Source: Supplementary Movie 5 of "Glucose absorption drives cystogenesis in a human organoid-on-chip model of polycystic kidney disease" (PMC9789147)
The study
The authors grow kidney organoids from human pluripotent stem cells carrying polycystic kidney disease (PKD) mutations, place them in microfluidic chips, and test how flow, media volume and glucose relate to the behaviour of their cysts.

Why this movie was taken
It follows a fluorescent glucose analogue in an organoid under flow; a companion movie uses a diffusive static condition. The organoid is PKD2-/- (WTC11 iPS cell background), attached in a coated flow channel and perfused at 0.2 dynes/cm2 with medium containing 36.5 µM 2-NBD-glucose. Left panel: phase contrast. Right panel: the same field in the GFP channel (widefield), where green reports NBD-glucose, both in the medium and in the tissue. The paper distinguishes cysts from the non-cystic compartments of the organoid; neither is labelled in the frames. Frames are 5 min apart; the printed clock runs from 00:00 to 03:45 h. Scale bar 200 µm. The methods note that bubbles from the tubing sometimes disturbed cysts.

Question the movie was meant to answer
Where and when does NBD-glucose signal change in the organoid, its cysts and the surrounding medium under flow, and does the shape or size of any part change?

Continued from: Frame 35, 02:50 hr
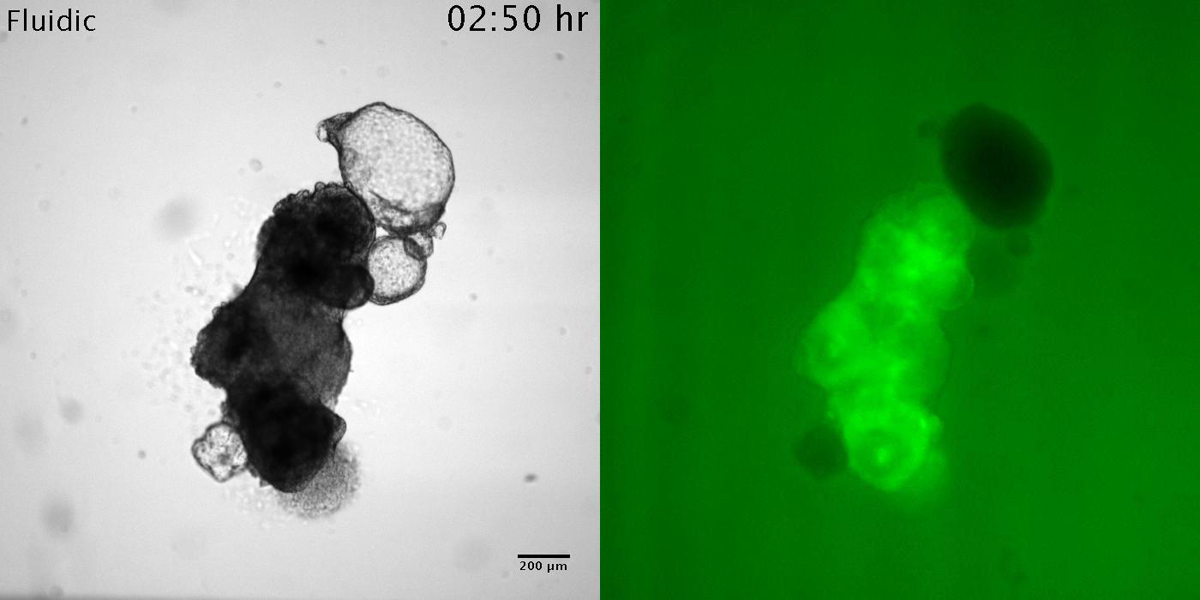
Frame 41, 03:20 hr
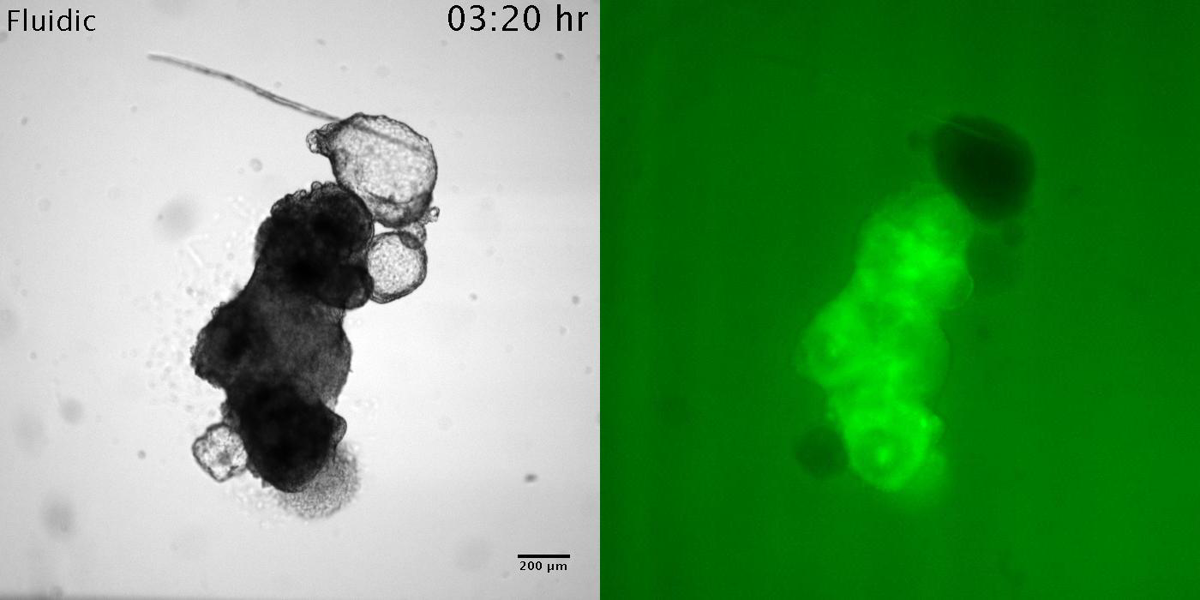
The larger paired cyst has lost fluid abruptly a second time. It roughly holds its size until 03:15, with refilling stalled and perhaps slightly reversed. By 03:20 it is about 10% shorter and somewhat narrower, with a newly angular, crinkled wall, implying a loss of perhaps a quarter of its volume, less than in the first collapse. Its NBD-glucose shadow shrinks and lightens, as before, probably from thinner lumen fluid, though slight tracer entry remains possible.

Filling, plateau and sudden loss now recur, suggesting an epithelium that reseals but leaks again. It gave way at a smaller size than before, so the earlier leak site may have stayed weak. A fibre, probably debris carried by the flow, lies across the cyst from 03:10 and could have dragged on or abraded the wall, but none was visible at the first collapse.

The smaller cysts do not enlarge. The dense lobes continue their slow gain of tracer without a jump, so the loss stays local to this cyst.

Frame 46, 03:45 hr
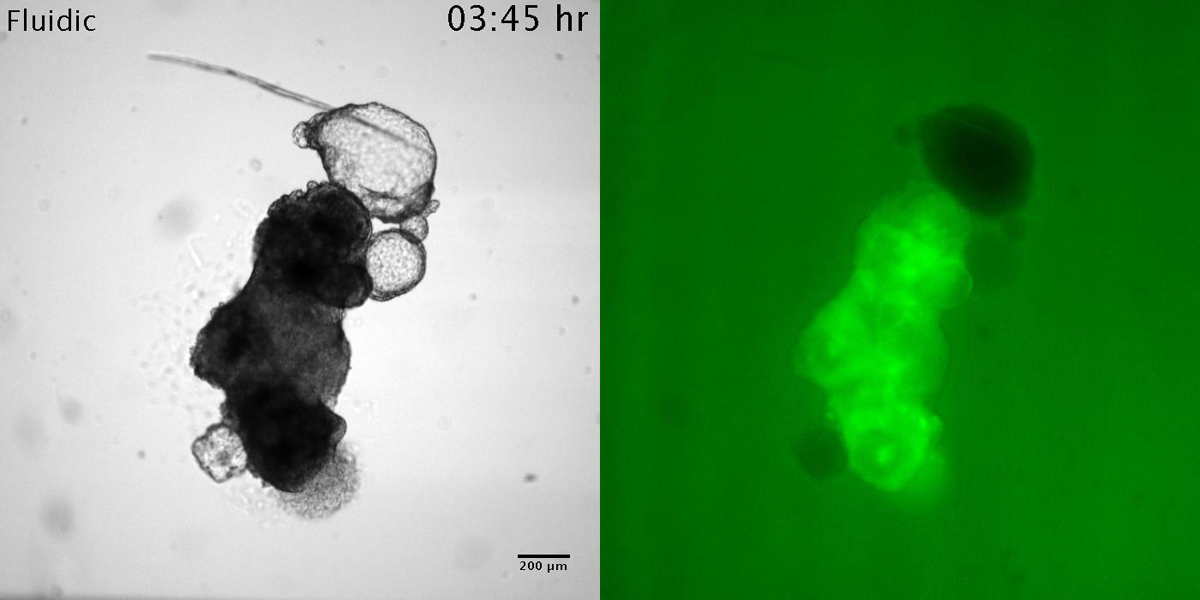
The larger paired cyst is refilling for a second time, so its epithelium has again resealed well enough to hold fluid. Over 25 minutes its NBD-glucose shadow gradually grows by about 8% in both length and width, darkening as the crinkled wall rounds out, although the outer edge stays slightly scalloped and a basal fold remains. Slow filling and sudden loss have now happened twice, which strengthens the case for continued fluid entry, probably solute-driven, interrupted by transient leaks. The fibre still lies across the cyst, so its presence does not prevent resealing.

The swelling sac lifts off its neighbour, exposing the small vesicle between them as a separate round body. The smaller cysts hold their size; the paired one now glows at about nine tenths of the medium, as if its lumen has nearly equilibrated.

The dense lobes end at their brightest, nearly twice the medium in places, and the middle lobe at about one and a half times, while the large lumen remains darkest. The tracer has therefore concentrated mainly in the probably non-cystic tissue and was still rising, slowly. Cyst swelling did not require visible tracer accumulation in the lumen, but whether unlabelled glucose drives it cannot be judged here.

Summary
The PKD2-/- organoid combines dense lobes, probably non-cystic, with thin-walled cysts. NBD-glucose surrounded it between 00:00 and 00:05 and the medium was level from 00:10. By 00:10 the dense lobes outshone the medium, about 1.4-1.5 times, consistent with uptake through glucose transporters, though binding could contribute. Their signal kept rising at a slowing rate to 1.7-1.9 times by 03:45, and the paler middle lobe rose from below the medium to about 1.5 times; no plateau was reached. The cysts appeared as dark volumes, so their epithelia initially excluded most tracer. From about 00:10 to 01:45 the larger paired cyst swelled from roughly 450 by 265 to 605 by 400 µm, its scallops vanishing between 01:20 and 01:25 as slack unfolded. It lost about half its volume between 01:45 and 01:50, refilled until 02:45, stalled, lost about a quarter between 03:15 and 03:20, and was partly refilled at 03:45. Slow solute-driven water entry interrupted by transient leaks fits this best, although neither a transporter nor a tear was seen. Its lumen stayed the darkest throughout, while the two smaller cysts' shadows faded without the cysts enlarging.

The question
The movie answers this partly. Timing in the medium and tissue is clear: tracer surrounds the tissue by 00:05, the dense lobes exceed the medium by 00:10, and they are still gaining at 03:45. Cyst signal is less clear, because widefield light mixes lumen, wall and overlying medium. The large lumen shows no visible accumulation, but steadily fading shadows at unchanged size suggest slow tracer entry into the smaller cysts, from about 0.65 to 0.9 of the medium in the paired one and 0.6 to 0.85 in the third. In the companion static movie a large cyst's shadow also fades and its rim lights up, so a dark lumen need not mean an impermeable wall. Size does change, mainly in the larger paired cyst, which grows to 01:45, collapses at 01:50 and 03:20, and refills each time. Some early profile change is tilting. Whether glucose causes the swelling is not shown, as no transport was blocked here.

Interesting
First, the large cyst cycles through filling, sudden loss and refilling. Its epithelium could act as a pressure-relief valve that parts and reseals, or flow, bubbles or the late fibre could have injured it. A cyst on another perfused PKD2-/- organoid from the study also shrinks suddenly and refills, so this is probably not peculiar to the fibre; the static cyst and another perfused one show no such loss. I am confident of the cycles, not the cause. Luminal dextran, a junction reporter and stopped flow would test this.

Second, neighbouring cysts seem to differ in permeability. The smaller paired cyst nears medium brightness by 03:45 at little changed width, while the much smaller vesicle beside it stays darker, opposite to what thickness alone predicts. I am moderately sure. Confocal lumen measurements with an inert dye, and SGLT or GLUT inhibitors, would separate leak from transport.

Third, the paler middle lobe is darker than the medium at 00:05 yet gains tracer longer than the dense lobes. It could be a cavity slowly collecting tracer, or tissue taking it up late. Glow spilling just beyond its edge is only about 5% above the medium, although light from tissue above or below it could still contribute. Optical sections and epithelial markers would distinguish these. In the study's pulse-chase movie, tissue signal fades over the washout, so retention is probably reversible rather than permanent trapping; a washout here would show whether this lobe empties as slowly as it fills.

